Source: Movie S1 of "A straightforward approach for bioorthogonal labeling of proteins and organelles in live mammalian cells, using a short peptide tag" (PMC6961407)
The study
The authors design a 14-residue N-terminal peptide tag (HA epitope, GGSG linker, then a non-canonical amino acid, BCN-Lys, encoded by an amber stop codon through genetic code expansion). A tetrazine-conjugated dye reacts with BCN-Lys, so that a protein can be labeled directly with a small fluorescent dye in live mammalian cells. They test the tag on several proteins and organelle markers.

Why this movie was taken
Alpha-tubulin, the subunit of microtubules, was the benchmark protein. COS7 cells expressing tagged alpha-tubulin were labeled with the far-red dye SiR-tetrazine and imaged live at 37 °C on a spinning-disk confocal (63x oil objective). Single grayscale panel; brighter means more SiR signal. No drug treatment is stated. Each frame is a maximum intensity projection of 3 z-slices, about 4 s apart; the printed clock (h:min:s) runs from 0 to about 63 s over 16 frames. Scale bar 10 µm.

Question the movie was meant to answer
Where does the dye signal lie in the cell, and does its pattern change, and how, over about one minute of live recording?

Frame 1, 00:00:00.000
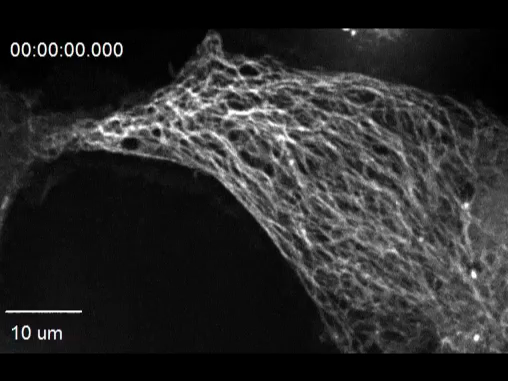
This COS7 cell has built its dye-labeled tubulin into an interphase microtubule array. The SiR signal follows long, curving, crossing filaments, which suggests that the tagged α-tubulin still pairs with β-tubulin and polymerizes. The filaments run along the cell's long axis, bend with its concave free edge and crowd together where the cell narrows into an extension. The brightest strands there are probably several overlapping or bundled microtubules, since three z-slices are projected together.

Dark oval gaps between filaments probably mark vesicles or other organelles that exclude tubulin. The haze between filaments could be unpolymerized dimers, out-of-focus polymer or unbound dye. The few compact bright spots are more likely dye or protein aggregates, or dye in endosomes, than microtubule structures: in the same paper's plasma-membrane movie, several bright SiR bodies lack the GFP fused to the tagged protein. A smoother, filament-poor area at the far side of the cell is probably the nuclear region, since SiR also fills nuclei without GFP in the peroxisome movie, but its border is unclear here.

In interphase 3T3 fibroblasts, microtubules grow at roughly 20 µm per minute (PMC6698575) by adding GTP-tubulin, and they shrink after losing their GTP cap, while motors and cell tension bend and slide the lattice. The next minute tests whether the labeled network stays filamentous and moves like a living one. A single frame cannot show that.

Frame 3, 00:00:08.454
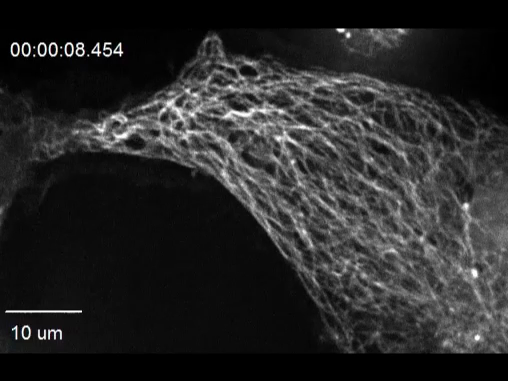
The array is behaving like a living network: over about 8 s, microtubules in the neck of the extension bend and shift sideways while the cell outline and the main filament tracks hold. The neck rearranges far more per step than the cell body does. There, strands that already bordered a small round gap at 0 s curl into a bright loop a few micrometers across around it, so the loop probably wraps an organelle. Just behind it, strands come to outline a cluster of rounded gaps, already forming at 4 s. The large dark oval beside the loop lengthens and shifts by roughly 0.6 µm toward the cell body, so organelles and filaments there probably push on each other. Motors pulling on cargo or lattice, with cell tension, could buckle the strands this way. Growth or shrinkage may contribute, but I can follow no single tip.

By contrast, the thick bright strand in the cell body and the strands along the concave edge largely persist, perhaps because bundling or crosslinking steadies them. The neighboring cell brightens, but fine detail in this cell's array is unchanged, so a general focus change is unlikely to explain the rearrangement in the neck.

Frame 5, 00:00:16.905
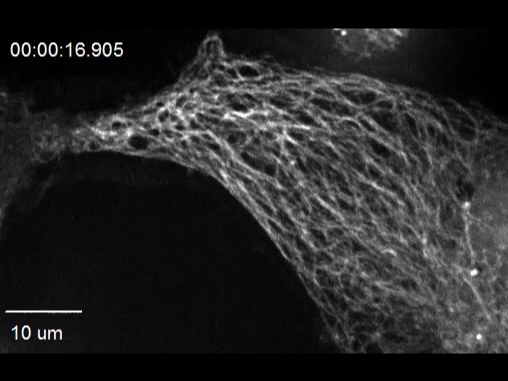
The microtubules in the neck of the extension undo their loop within about 4 s: the curled strand is already opened or flattened at 12.7 s, and by 16.9 s a finer mesh has replaced it, yet the small round gap it encircled stays nearly in place. Such quick reversal fits flexible filaments that buckled around an organelle under a passing load and then relaxed or were pulled elsewhere, probably by motors. Depolymerization or a move out of the imaged slices could also remove the loop, and I see no tip that would decide it.

The large tubulin-free oval beside it stays intact and creeps roughly half a micrometer further toward the cell body, so it behaves like a discrete organelle, perhaps a vacuole, rather than a chance gap between filaments. Behind it, the cluster of rounded gaps is reshaped but not dispersed.

In the cell body, strands shift around the gaps, while the bundles along the concave edge hold their course. The thick bright strand persists, fading no faster than the cell as a whole. Beside the probable nucleus, a bright rod about 1 µm long that lay along its filament until 8 s swings away from it by 12.7 s and lies nearly crosswise at 16.9 s, with little travel. A body attached at one point would pivot this way.

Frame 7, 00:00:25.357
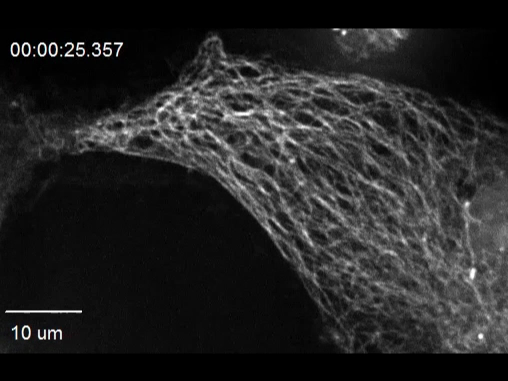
The microtubules near the neck keep rearranging sideways, and the motion now reaches the tracks that looked steadier. Just inside the concave edge, strands that ran as one thick band separate by 25.4 s around a slit a few micrometers long, so that band was probably several loosely coupled microtubules, and my earlier view that bundling holds them in place was too strong. Motors, shifting organelles or relaxing tension could pry them apart. The outermost strands keep their course.

The tubulin-free oval creeps another half micrometer or so toward the cell body and becomes longer and tapered. A deformable organelle squeezed between filaments would do this, though its border is now less distinct. In the cell body, the kinked bright strand straightens into a short bar beneath widening gaps.

The bright rod beside the probable nucleus swings back from its crosswise tilt into line with its filament by 21 s and stays there at 25.4 s, moving only about 0.3 µm. It keeps its rod shape, so this is a pivot rather than a change of form; it may be an endosome or aggregate held at one point.

In the faint neighboring cell beyond the extension, a bright body moves more than 1 µm toward the extension, probably cargo under transport.

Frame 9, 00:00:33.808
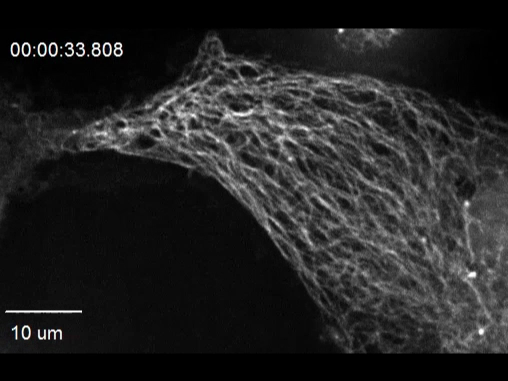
The bright body beside the probable nucleus pivots again while its filament stays put: the rod, about 1 µm long, lies along the strand at 25.4 s, tilts by 29.6 s and sits nearly crosswise by 33.8 s, with little net travel. This second swing within half a minute supports a body held at one point rather than along its length, as an endosome or aggregate pulled by motors or jostled by neighboring filaments might be. The lower bright spot meanwhile moves about 0.6 µm toward the rod.

The microtubules keep flexing elsewhere. The short straight bar in the cell body bows into a shallow curve under its gap, and the slit inside the concave edge becomes less distinct as strands lie closer together again, so that separation was partly reversible. Toward the lower cell body, a long arched strand becomes more continuous; bending into the imaged slices would explain this as well as growth.

The tubulin-free oval in the neck persists with a clearer border and slows, moving only about 0.3 µm, which supports a discrete organelle.

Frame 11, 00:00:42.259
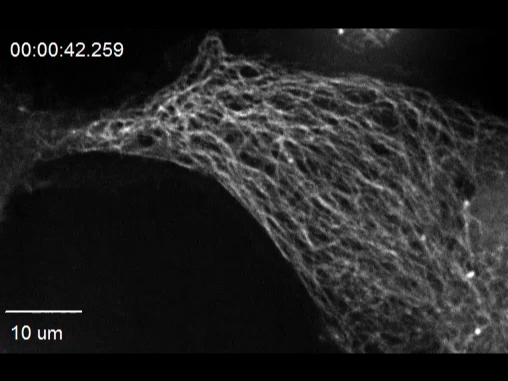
The microtubules at the base of the neck spread into an open mesh, mostly between 38 and 42 s. Strands that lay close together inside the concave edge now arch separately around elongated gaps, so the slit seen earlier was one episode of repeated parting and closing. Deeper in, strands diverge above a bright spot around a sharper wedge-shaped gap, while the bowed bar dims more than the cell as a whole and looks more angular. Motors or shifting organelles could drive this; fine detail across the array is unchanged, so focus is a less likely cause.

A thin angular strand also stands out beyond the tip of the extension, in a faint area that has held looping strands since the start. Growth could contribute, since 8 s at the roughly 20 µm per minute measured in 3T3 cells (PMC6698575) adds nearly 3 µm, but existing strands bending into the slices would look the same.

Beside the probable nucleus, the rod swings partly back toward its filament by 38 s and tilts away again by 42 s without leaving its place, which supports a tethered, rocking body. The lower bright spot moves about 0.4 µm closer to the rod by 38 s, then backs off about half a micrometer. The oval in the neck persists but looks smaller.

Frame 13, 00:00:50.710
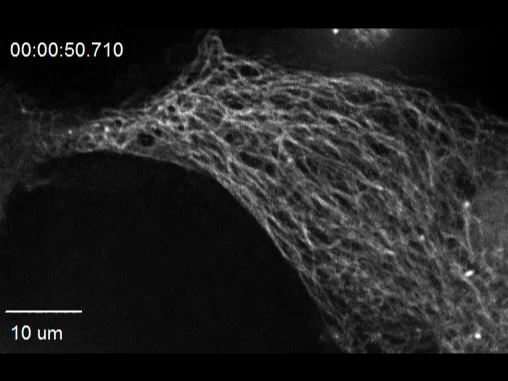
The microtubules at the base of the neck close the open mesh they had just formed and curve into a new arrangement. The arches beside the concave edge begin to flatten and draw together by 46.5 s and are closer still by 50.7 s, so this parting also reverses within about 8 s. By 50.7 s, strands on the opposite side of the neck outline a ring about 2-3 µm across, next to a strand bowed toward the cell body. Bending around an organelle or buckling under motor forces would explain these curves. Growth alone would not easily produce both so quickly, although strands entering the imaged slices could contribute.

The tubulin-free oval and a small round gap near it hold their places while the filaments rearrange, so both are probably organelles.

Beside the probable nucleus, the rod stays nearly crosswise throughout, without traveling far, consistent with a tether. The lower bright spot moves back away from it to where it was earlier.

Outside the cell's far edge, next to the neighboring cell, a faint strand becomes distinct. About 3 µm of it shows at 42 s, and by 50.7 s it continues at least 3 µm further along the edge. That would suit a growing microtubule, but an existing strand brightening or bending into view could look the same.

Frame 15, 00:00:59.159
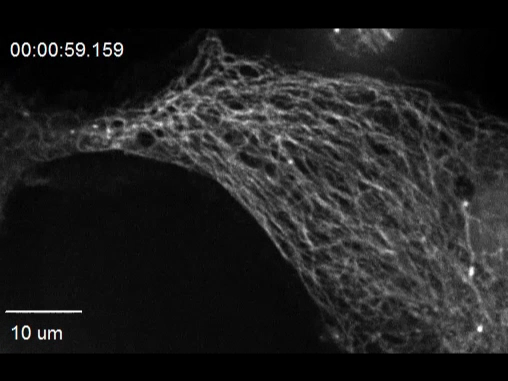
The microtubules at the base of the neck relax from curves into straighter, more parallel tracks. The strand bowed toward the cell body flattens within about 4 s, and the ring beside it persists at 54.9 s but is compressed and indistinct by 59.2 s. Such recoil fits flexible filaments released from a motor or organelle load, although strands leaving the imaged slices could contribute.

The tubulin-free oval rounds up and keeps its small neighbor, as a deformable, vacuole-like organelle would when less squeezed.

Outside the cell's far edge, the faint strand now reaches about 1 µm further, and its base coils into a small loop. A filament pushed along its length would buckle like this, though its end is too faint to separate growth from sliding.

Beside the probable nucleus, the rod stays crosswise until 54.9 s, then swings into line with its filament by 59.2 s, again with little travel. In the same step the lower bright spot moves about 1 µm along the filament's path toward the rod. Motor transport is plausible, but the strand carrying it could have shifted instead. The side arm of the forked filament above the rod dims by more than the cell as a whole, so it may be shortening or leaving the slices.

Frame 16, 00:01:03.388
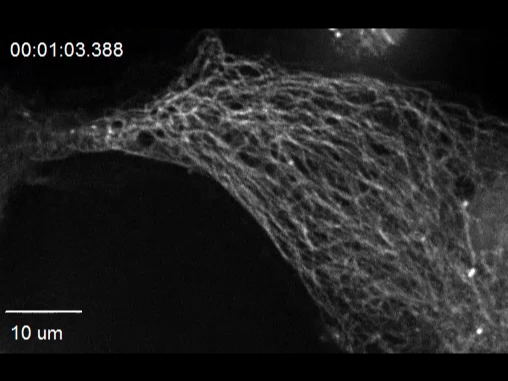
The microtubules at the base of the neck shift once more within about 4 s. Segments line up as one angular strand with small gaps beneath it; a strand of this course was there earlier in the minute, so the filaments return to it rather than buckle anew. The tracks along the concave edge keep their course. The tubulin-free oval and its small neighbor hold their places, again behaving as discrete organelles. Outside the cell's far edge, the small loop at the base of the faint strand opens out, while its end gains little if any length.

Beside the probable nucleus, the rod tilts away from its filament without traveling, still as if tethered. The lower bright spot slips back roughly 0.3 µm, away from the rod, which weakens my suggestion of directed transport and favors back-and-forth motion or a shifting strand.

Over the minute, the dye signal stays filamentous and the array keeps its overall layout while its local mesh repeatedly bends and relaxes. The signal falls steadily by about 30% without losing fine detail, which fits bleaching. The tagged tubulin therefore remains in a mobile network, but growth and shrinkage at individual tips remain unresolved at this density and frame interval.

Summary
This COS7 cell holds its dye-labeled α-tubulin in a dense interphase microtubule array that runs along its long axis, follows its concave edge and converges into a narrow extension. Over 63 s the cell keeps this layout while the microtubules flex locally, most of all in the neck. There, strands curl into a loop around a small lasting gap by 8 s and open by 12.7-16.9 s. At the neck's base, strands part around a slit at 25 s, spread into an open mesh by 42 s, draw together by 50.7 s and straighten by 59 s. Such reversals suit flexible filaments loaded and released by motors, organelles or cell tension; fine detail across the array stays constant, so focus drift explains little of it. A tubulin-free oval creeps about 2 µm toward the cell body by 34 s (about 3 µm per minute), then stays nearly in place as it rounds up. A bright rod beside the probable nucleus repeatedly pivots with little travel. Outside the far edge, a faint strand lengthens by several micrometers after 42 s. It is the best candidate for growth, but I could establish no single growing or shrinking tip.

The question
The dye signal lies mainly on a filamentous network typical of microtubules, with haze between filaments and a few compact bright bodies. The frame at 0 s shows this, and the pattern is still filamentous at 63 s. The array's layout persists, but its local mesh bends, parts and closes within 4-8 s, as seen at 8-17, 25-34 and 38-59 s. The signal in the cell falls steadily by about 30% with its sharpness unchanged, which fits bleaching; the neck loses somewhat more, about 40%. The movie answers clearly where the signal lies and that it rearranges, but only partly how: bending is well supported, polymerization dynamics are unresolved. It has no second microtubule marker or unlabeled control, so it cannot prove specificity or normal dynamics.

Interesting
1. The microtubules at the neck and its base bend and relax repeatedly, while the outermost strands along the concave edge of the cell body keep their course and the cell's outline there moves less than about 0.2 µm. The edge bundles may be crosslinked or under tension. I am fairly sure of the difference, unsure of the cause. Faster volumetric imaging with kinesin, dynein or myosin II inhibition would test it.

2. The tubulin-free oval drifts, tapers at 25-34 s and rounds up by 63 s, while several other dark gaps in the cell body stay within about 0.7 µm of their starting places as filaments flex around them. These are probably organelles, the oval perhaps a deformable vacuole squeezed between filaments; I am moderately sure. Co-imaging endolysosomal and lipid-droplet dyes with microtubules, with and without nocodazole, would identify it and test what moves it.

3. The bright rod swings between lying along its filament and nearly crosswise several times, first by 12.7-16.9 s, suggesting attachment at one point. It could be an endosome holding dye or an aggregate; in the same paper's membrane movie, several SiR bodies lack the tagged protein's GFP. Its tethering is moderately supported, its identity is a guess. Endosome markers and a dye-only control without tagged tubulin would separate these, and motor inhibition would test whether the rocking is driven.

4. The faint strand outside the far edge appears to gain at least 3 µm between 42 and 51 s, no slower than the roughly 20 µm per minute at which microtubules grow in 3T3 cells (PMC6698575), and then forms and loses a loop at its base. Growth is a guess; sliding or bending into view is possible. A plus-end marker such as EB3 would decide.

